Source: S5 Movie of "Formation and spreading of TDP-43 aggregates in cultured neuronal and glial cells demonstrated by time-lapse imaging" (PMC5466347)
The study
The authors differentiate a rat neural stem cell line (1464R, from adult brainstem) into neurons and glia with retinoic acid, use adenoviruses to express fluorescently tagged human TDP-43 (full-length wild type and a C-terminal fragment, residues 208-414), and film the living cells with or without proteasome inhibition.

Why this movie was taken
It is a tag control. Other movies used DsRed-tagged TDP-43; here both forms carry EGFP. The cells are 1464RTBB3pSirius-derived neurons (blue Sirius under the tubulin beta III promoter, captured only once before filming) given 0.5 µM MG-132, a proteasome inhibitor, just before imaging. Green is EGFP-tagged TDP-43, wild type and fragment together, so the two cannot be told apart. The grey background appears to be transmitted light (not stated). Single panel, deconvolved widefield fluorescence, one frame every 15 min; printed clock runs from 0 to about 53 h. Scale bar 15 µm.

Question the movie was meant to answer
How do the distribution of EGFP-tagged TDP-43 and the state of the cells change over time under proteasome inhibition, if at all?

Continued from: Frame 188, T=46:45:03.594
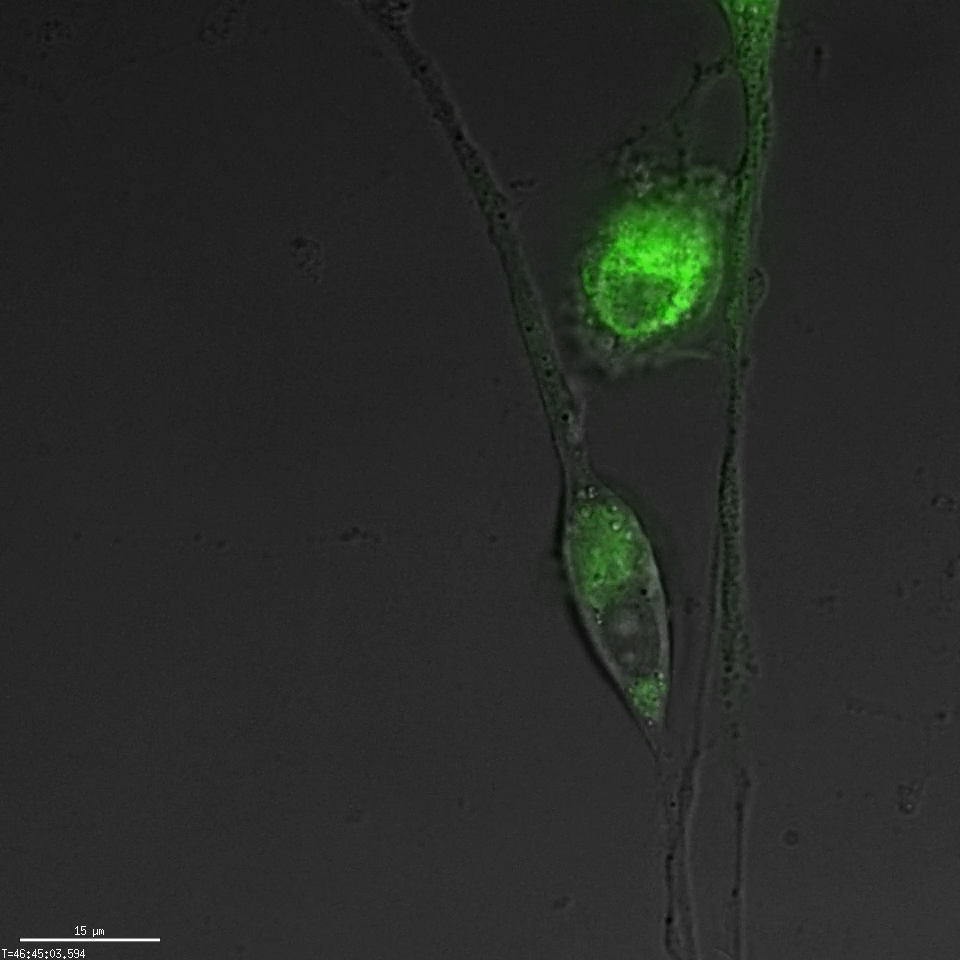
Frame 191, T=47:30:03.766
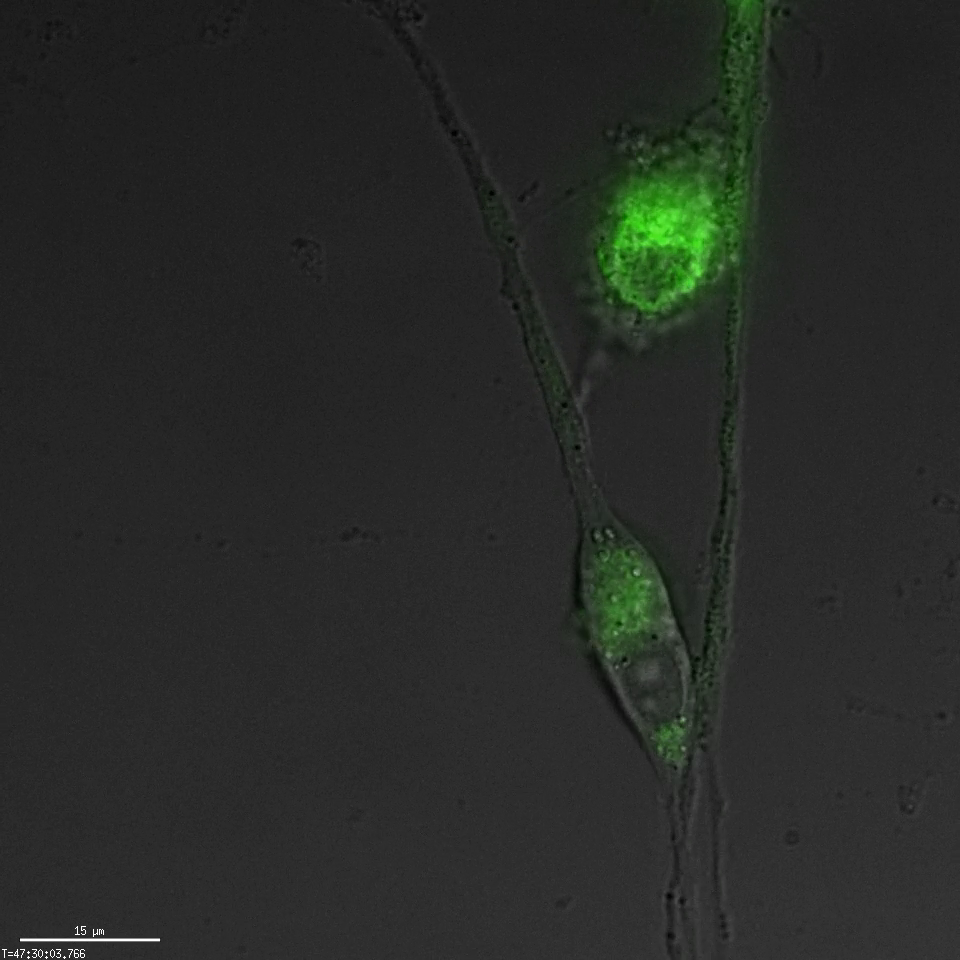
The neuron is pulled back toward the upper cell's long process, so most of its last drop reverses. It rises about 3 µm, fastest in the first 15 minutes, while the beaded strands to that process shorten and its flank comes close against the cable. This fits elastic tethers under tension more than free drift. The stalk, previously compressed, is drawn out again into a slender, oblique link whose foot stays on the adjoining cell's process.

The adjoining spindle slides steadily another 5 µm or so, keeping a clear nucleus and weakly EGFP-positive poles. The lower part of the upper cell's process swings in until it lies against this cell, probably renewed zippering by adhesion and tension.

The neuron's meshy cap keeps its flat border with the dimmer nucleus, and the fringe sheds no fragments. Its EGFP total stays flat, so it shows no recovery of synthesis; whether its membrane still holds cannot be read from label locked in condensates.

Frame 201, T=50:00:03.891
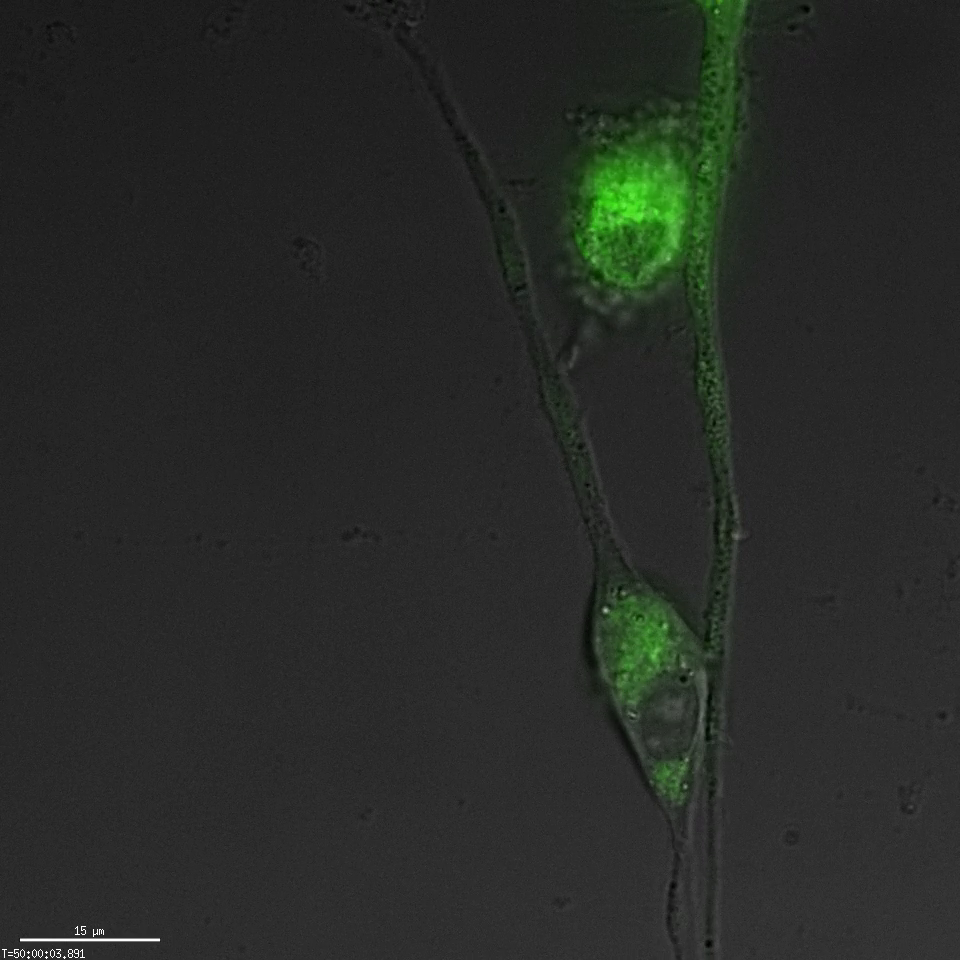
The neuron remains a passive, unchanging body, still holding its EGFP-TDP-43 in a cohesive store while its neighbours move it. It wanders by about 1-3 µm until 49.5 h, then shifts roughly 4 µm up and away from the upper cell's long process by 50 h. That process bends the same way, so the two probably remain linked or pressed together. The stalk travels with the neuron, its foot sliding up the adjoining cell's process while that cell moves about 5 µm downward. The foot therefore behaves as a sliding contact rather than a fixed anchor.

The upper cell's process thickens beside and below the neuron, and a granular swelling appears farther along it by 49.5 h. This probably reflects cytoplasm redistributing along the process, although simple shortening could also widen it. The adjoining spindle broadens around a rounder, clear nucleus, and EGFP at both poles brightens by about a fifth. It is still accumulating TDP-43 while the neuron's total stays flat, so bleaching or fading illumination does not explain the neuron's plateau.

The neuron's cap keeps its flat nuclear border and its mesh pattern, and its fringe persists without shedding fragments. Blur varies with focus, so nuclear redistribution is not established.

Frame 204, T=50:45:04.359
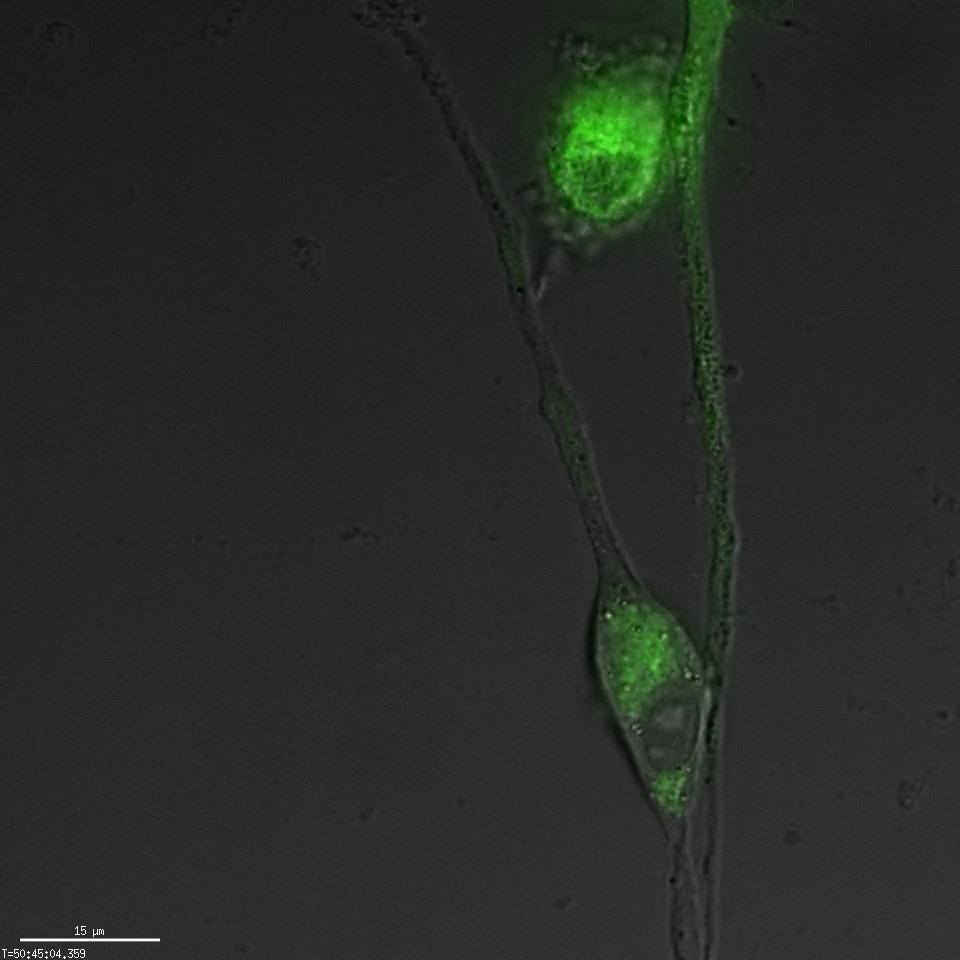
The damaged neuron is hauled rapidly toward the upper cells, while its EGFP-TDP-43 store rides along intact. It travels about 7.5 µm in 45 minutes, roughly half of it in one step between 50:15 and 50:30. The upper cell's long process bends the same way, so the pull probably passes through surface contacts and tethers between them. A fast step within a sustained pull suggests resistance giving way under tension rather than crawling by the neuron.

The stalk's foot climbs a similar distance along the adjoining cell's process, while a dark granule inside that process hardly moves and the cell itself slips only about 1 µm. This strongly supports a sliding contact. A small round body on the upper cell's process, probably the same one throughout, moves about 17 µm the same way, perhaps carried by membrane flow toward the soma.

The cap keeps its flat border with the dimmer nucleus, and the fringe sheds no fragments, so the neuron's own state shows no visible change.

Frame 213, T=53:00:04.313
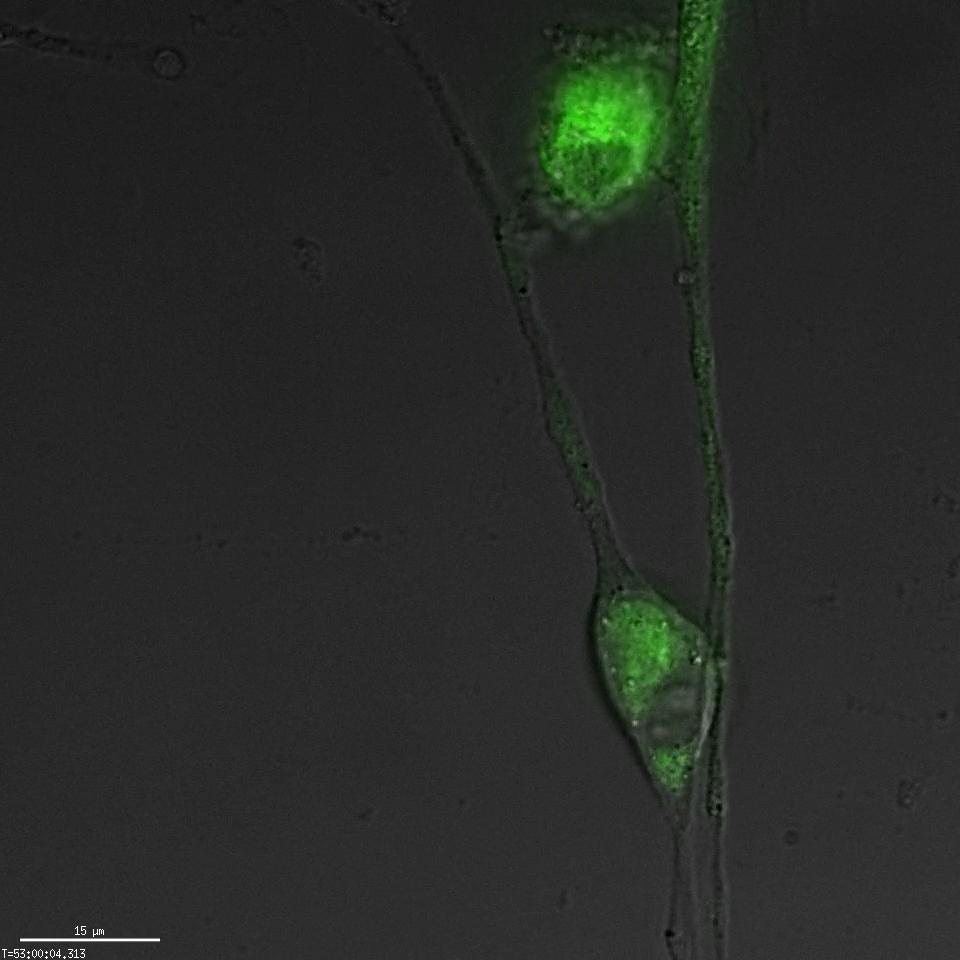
The neuron is still being shuttled by its contacts, with its EGFP-TDP-43 store intact. It dips about 2 µm, rises 6-7 µm by 52:15, then gives back roughly half by 53 h, as expected of a tethered body under shifting tension. The stalk's foot climbs about 6 µm past a nearly stationary granule in the adjoining process, again supporting a sliding contact, and the stalk shortens. A filament curls from it at 52:30 and is gone by 53 h, probably a slack tether. The small round body climbs with the neuron and then partly reverses, weakening my suggestion of steady membrane flow toward the soma.

The upper cell's process thins as if stretched. The adjoining cell stops sliding but keeps brightening at both nuclear poles, so it is alive and still accumulating TDP-43. An unlabelled process with a rounded end enters nearby.

Fifty-three hours into MG-132, the neuron retains a meshy cap against a dimmer nucleus and a damaged-looking fringe, without gaining EGFP. The condensate has outlasted the cell's visible activity; whether the neuron is alive cannot be read from it, and without an untreated cell here neither condensation nor damage can be assigned to MG-132 alone.

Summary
The neuron makes extra TDP-43 from viral vectors, while proteasomes and autophagy would normally clear the surplus. With proteasomes inhibited, supply exceeds removal: its EGFP rises until 37.75 h. EGFP-TDP-43 starts dim and diffuse, and a first compact inclusion sits beside the nucleus by about 4.5 h. Many cytoplasmic foci follow by 13.5 h and gather around it into a juxtanuclear cap by about 20 h, which keeps growing. The cap's cohesion and flat border with the nucleus fit an aggresome, probably collected by dynein along microtubules, though vacuoles or lysosomes could contribute to its meshy texture. The nucleus keeps diffuse label, with a modest dip by 13.5 h but no sustained loss while in good focus.

The soma rounds from about 11 h and becomes ovoid by 25 h. From 28 to 37 h neurites retract or zipper into taut cables. The neuron's margin turns knobbly and its nuclear outline is lost by 37.75 h; EGFP then falls by about a fifth by 40 h and stays flat. To 53 h it is a ragged, passively moved body with a frozen cap, probably dead or dying, while a neighbouring spindle keeps brightening.

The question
Partly answered. EGFP-tagged TDP-43 changes from diffuse (0 h) to discrete inclusions (4.5-13.5 h) to a persistent juxtanuclear store (20-53 h; clearest at 28:30 and 34:30). Condensation therefore does not require DsRed; similar caps form in the DsRed companion movie with MG-132. In neuroblastoma cells an untagged C-terminal fragment also forms inclusions (PMC2941488), so EGFP is not necessary either, though its contribution here is not excluded. In the companion movie without MG-132, labelled TDP-43 stays mainly nuclear to 58 h without such caps, but cytoplasmic puncta occur and one puncta-bearing cell breaks down near 28 h, so neither puncta nor death is specific to the drug. Where only the fragment carries EGFP, it forms a matching cap, so this cap is probably rich in fragment. The shared tag cannot prove that or establish nuclear depletion, and this movie has no untreated cell or EGFP-only control. No death marker is present, and focus limits late brightness comparisons.

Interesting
1. The spindle-shaped neighbour roughly doubles its EGFP at the nuclear poles between 40 and 53 h, with little in its nucleus and no large inclusion. It may be below a condensation threshold or express mostly fragment. Confidence: high for the rise, low for the cause. Test: tag the two forms differently and relate each one's dose to inclusion onset.

2. The fine neurite meshwork present at 0 h is sparse at 28:30 and nearly gone by 34:30, while somata and thick cables persist. Thin neurites may be more vulnerable to proteasome stress or tension. Confidence: high for the loss, low for the cause. Test: film vehicle-treated and untransduced cultures, with caspase, axon-degeneration or myosin inhibitors.

3. After about 40 h the neuron's cap stops growing and keeps its mesh pattern for hours, although before injury it was reworked within 3 h. In a companion neuron the cap likewise froze and survived after nuclear DsRed-TDP-43 was lost. Retained condensate is therefore a poor sign of survival. Confidence: high for the freezing, moderate that it marks death. Test: add a soluble reporter and a membrane-integrity dye, and measure cap mobility by photobleaching before and after.

